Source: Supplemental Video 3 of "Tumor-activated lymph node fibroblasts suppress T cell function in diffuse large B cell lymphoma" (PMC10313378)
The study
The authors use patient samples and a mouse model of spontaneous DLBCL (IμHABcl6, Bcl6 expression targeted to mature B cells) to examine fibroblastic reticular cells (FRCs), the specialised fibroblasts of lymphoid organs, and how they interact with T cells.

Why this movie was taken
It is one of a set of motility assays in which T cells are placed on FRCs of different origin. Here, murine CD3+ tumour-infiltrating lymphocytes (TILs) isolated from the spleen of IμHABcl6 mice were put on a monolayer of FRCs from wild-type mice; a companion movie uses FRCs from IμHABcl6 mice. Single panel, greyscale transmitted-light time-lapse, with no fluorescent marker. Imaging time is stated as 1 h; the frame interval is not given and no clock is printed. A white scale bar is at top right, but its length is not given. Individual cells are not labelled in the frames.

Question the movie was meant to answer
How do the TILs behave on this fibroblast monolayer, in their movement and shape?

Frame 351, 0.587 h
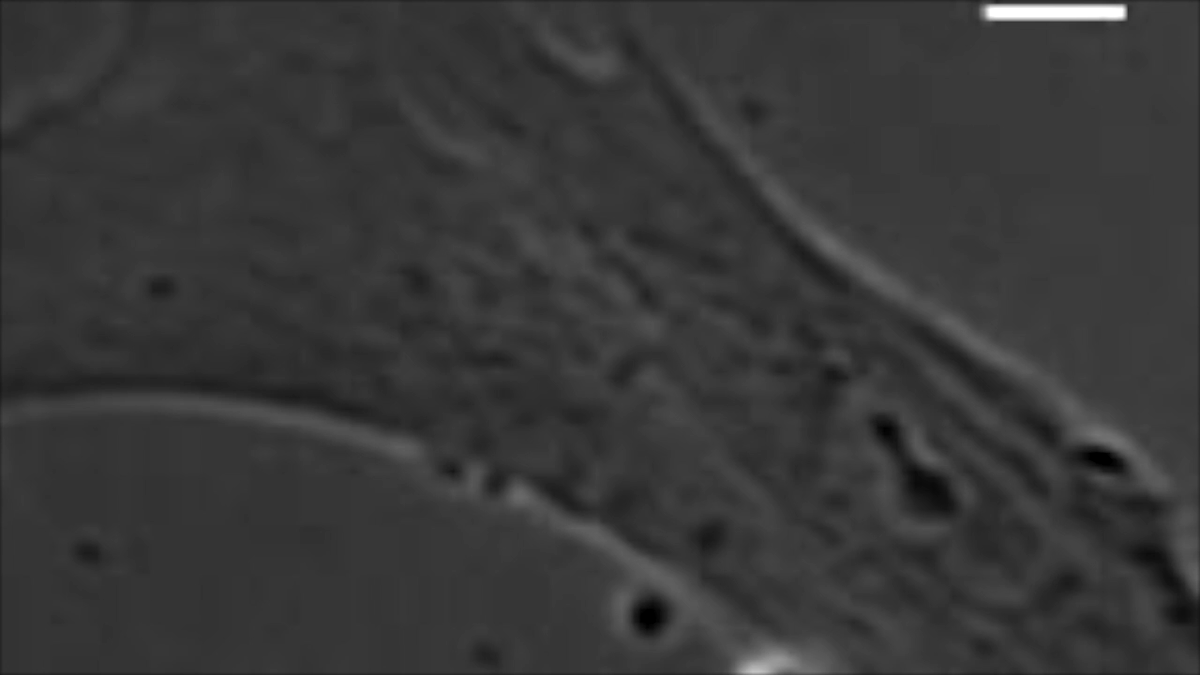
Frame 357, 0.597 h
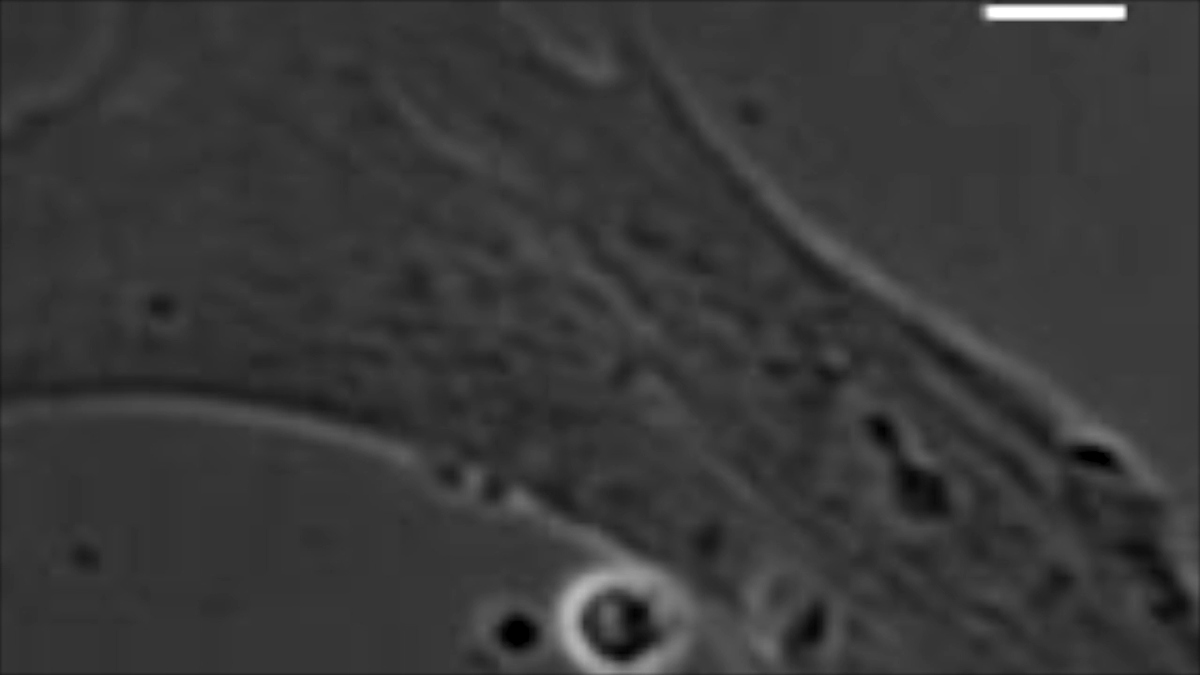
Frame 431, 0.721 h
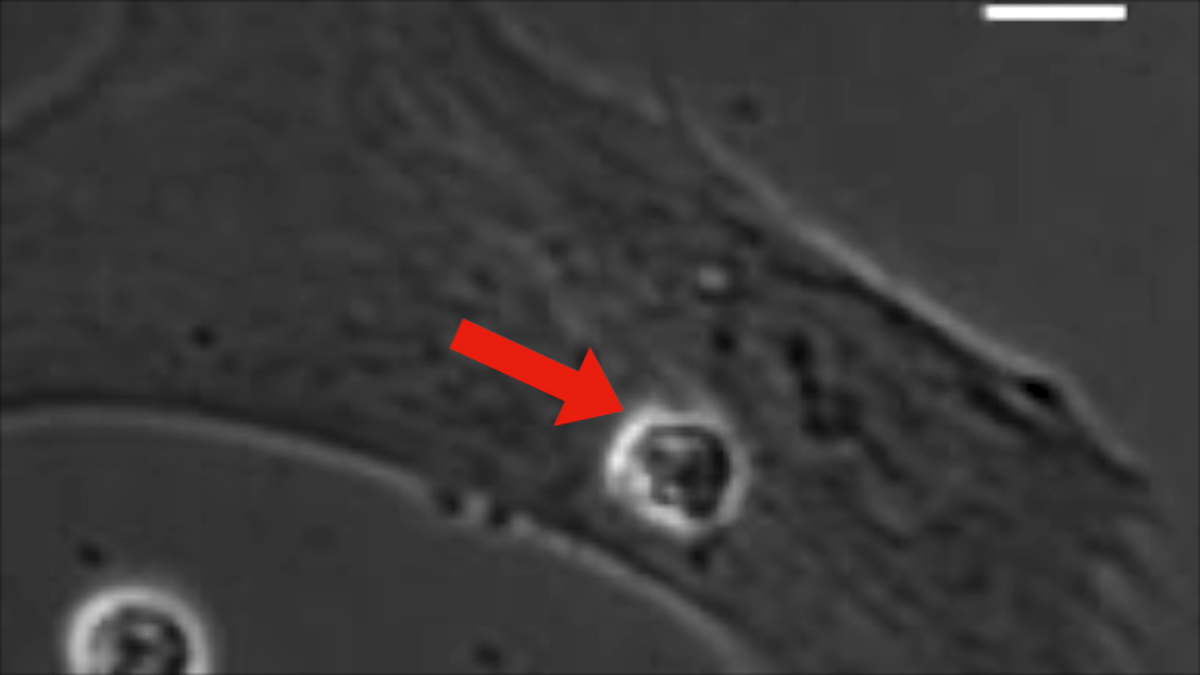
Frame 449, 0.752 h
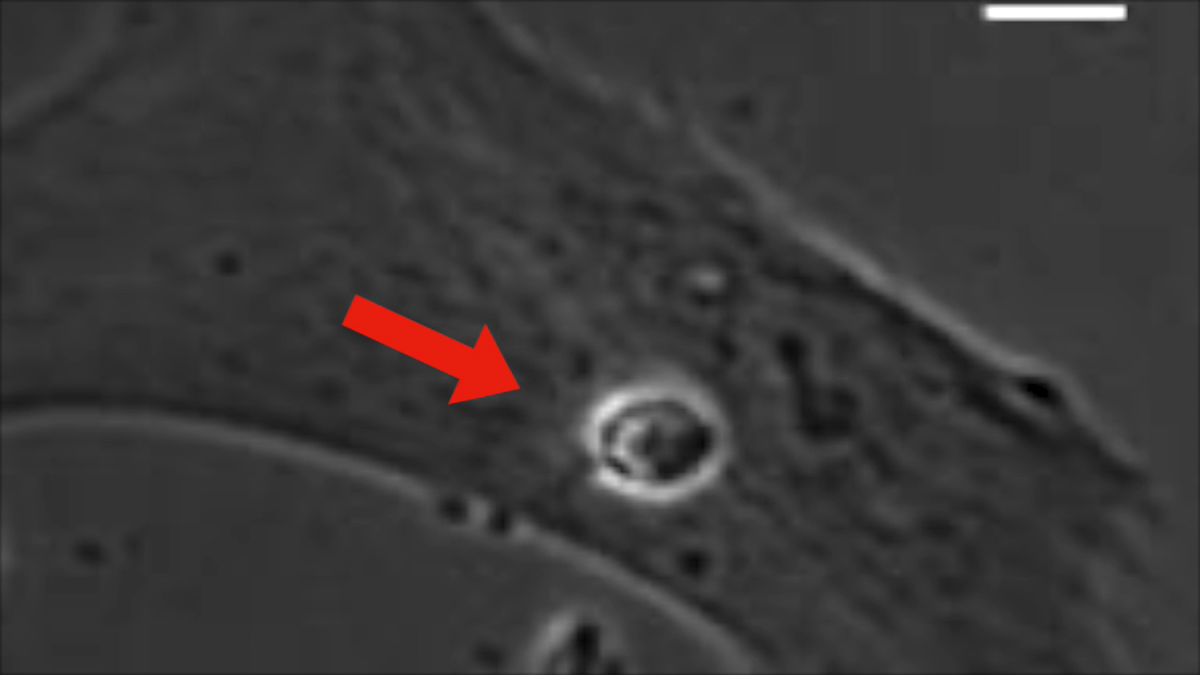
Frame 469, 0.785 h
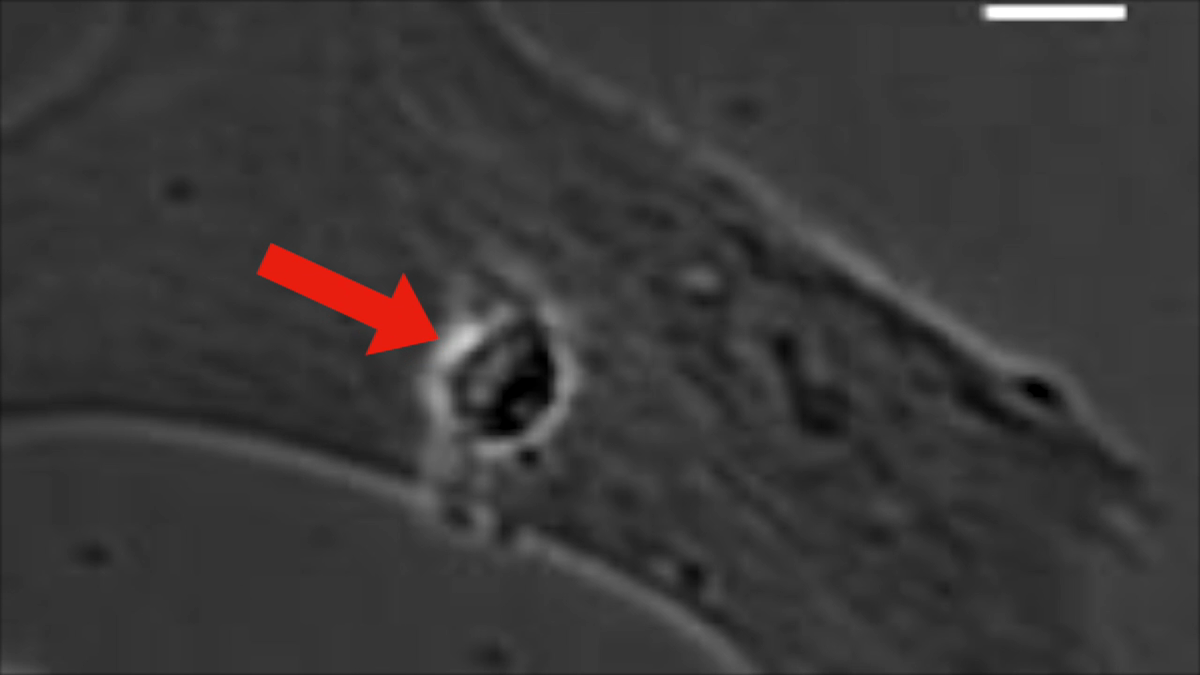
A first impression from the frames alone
The FRC abruptly retracts one end while a TIL enters from that side. Seen: between about 0.597 and 0.656 h the nucleoli and far-margin corner shift together by roughly 0.6 of a TIL diameter. Bare substrate then opens at that end, crossed by fine parallel lines. Much of the shift is already present at 0.628 h, when the TIL is first seen again near the edge of the view, so the TIL may follow the release rather than cause it. Known: fibroblasts under actomyosin tension jump forward when a trailing adhesion fails and leave retraction fibres. Inference: T-cell contact or traction could trip an adhesion that is already loaded, or the retracting FRC could carry the TIL into view. A round cell and two out-of-focus bodies also cross at 0.628 h, so a disturbance of the medium is a third possibility.

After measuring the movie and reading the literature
Fibroblast end snaps back as T cell arrives
In one fibroblast in one movie, one end snapped back by about two thirds of a T cell's width in about three minutes of movie time, in the same image as a T cell came into view there; the fibroblast was already creeping the same way, and whether the T cell caused it cannot be tested here.

Three tests that a T-cell trigger would need cannot be run: the failing end lies outside the frame, no movie lacks T cells, and there is no adhesion or force marker. What follows is one event in one fibroblast.

A fibroblast pulling on its attachments stores tension; when an end lets go it springs back and leaves thin strands. The flagged event looks like this. The movie holds 120 distinct images, about 30 s apart if the stated hour is right, although the supplement gives 1-min intervals. In the tracked part (k31-k119) the nucleoli and far corner usually move 1-3 px per image. At k73 and k74 the nucleoli leap 26 and 38 px and the corner 24 and 23 px. By k78 they have moved 77-91 px, 0.5-0.6 of a round TIL's width. Substrate specks and scale bar do not jump, and movement is largest at the lower right and almost nil at the left. It is real movement of the cell. Lines then cross the uncovered area and fade; that they are retraction fibres on bare substrate is inferred.

What came first? A TIL appears at the border in k73, the image of the first leap. Corner creep in the same direction had risen from 0.2-0.3 px per image (k40-60) to 1.5 (k60-66) and 3.5 (k66-72), and in k66-72 no TIL is visible at that end. The end was already giving way. Against a purely self-driven release, the rise began while a TIL was at or just leaving that end, and contact off frame may have continued. The order is therefore unresolved.

The TIL then moves about 65 px while the nucleoli and corner move 13-14 px, so riding on those parts does not explain its entry, though the unseen tail may have moved further. The left margin shows no clear inward pull, which argues moderately against whole-cell contraction.

In the one testable companion movie, S4, no comparable jump was found, but the detector is not specific: after drift correction it did not rank this event first even here. S1 and S2 could not be scored.

The source paper follows only TILs in these assays. Abrupt tail retraction is described as usual for fibroblasts in PMC10881163, and contact-triggered fibroblast retraction is published for macrophages in PMC11498225. The event is real and its ordinary explanation known; the T-cell trigger is an untested lead. The uncropped field, with FRC retractions counted with and without TILs, would decide.

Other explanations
1) TIL traction or contact trips a loaded adhesion. For: the TIL enters from that side in the same image; rise in creep overlaps the earlier TIL's stay. Against: fastest creep comes with no TIL visible. About 30%, not excluded.
2) Contact-triggered contraction of the whole FRC. Against: movement is graded from one end, and left-margin readings at unobstructed images keep moving outward about 2 px/image before and after. The left-margin template track loses lock around k75-k77, so this is moderate evidence. About 5-10%.
3) The FRC carries the TIL into view. For: shared direction. Against: the TIL moves about 65 px where visible landmarks move 13-14 px, and TILs elsewhere step 70-80 px unaided. The unseen tail may move more than these landmarks. About 25% as a contribution; compatible with the main reading.
4) Stage shift: excluded by the specks. Flow as a trigger: cells do drift past at this time; about 5%.
5) Focus change: k72 looks slightly softer, but that cannot give a graded 80-90 px shift.

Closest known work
Nearest: PMC10881163 (opened) states that fibroblasts migrate with irregular, abrupt retractions of a narrow trailing edge, often appearing passive and due to release of adhesions. Same: the event. Differs: no FRCs or T cells; a background statement in a keratinocyte study. Left as new: only one instance in an FRC with a TIL nearby.
PMC11498225 (opened): profibrotic macrophage contact triggers fibroblast calcium, contraction and local membrane retraction (alpha-v-beta-3, Piezo1). Same: leukocyte contact with fibroblast retraction. Differs: macrophages, lung fibroblasts, and it has the controls missing here.
PMC5390003 (opened): colon cancer spheroids cause CAF retraction through 12(S)-HETE and RHO/ROCK. Differs: tumour spheroids.
PMC8325952 (opened): CLEC-2+ dendritic cells inhibit FRC contractility and allow spreading, the opposite sign.
PMC8039384 (search abstract only): forces between leukocytes and endothelium.

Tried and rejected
Results against or weakening my reading: the block-matching detector ranks k74 and k73 first in the main movie before drift correction (13 and 12 blocks) but barely above later images where the TIL crosses the FRC (12 and 11); after drift correction the jump does not rank first (k97 12, k75 10, k74 8). So it is not specific, and its low counts in S4 (at most 2, or 4 after correction) are only weak evidence of absence. In S1 and S2 stage jumps and many TILs swamp it. Local-variance TIL segmentation failed; the intensity-based one also picks up the bright corner. One cross-movie script returned nothing. Optical flow near the TIL is contaminated by its halo. Tracks of a cell-surface dot, the left corner and the left margin lose lock when cells pass. Scale-bar length is not given, so no micrometre claims.

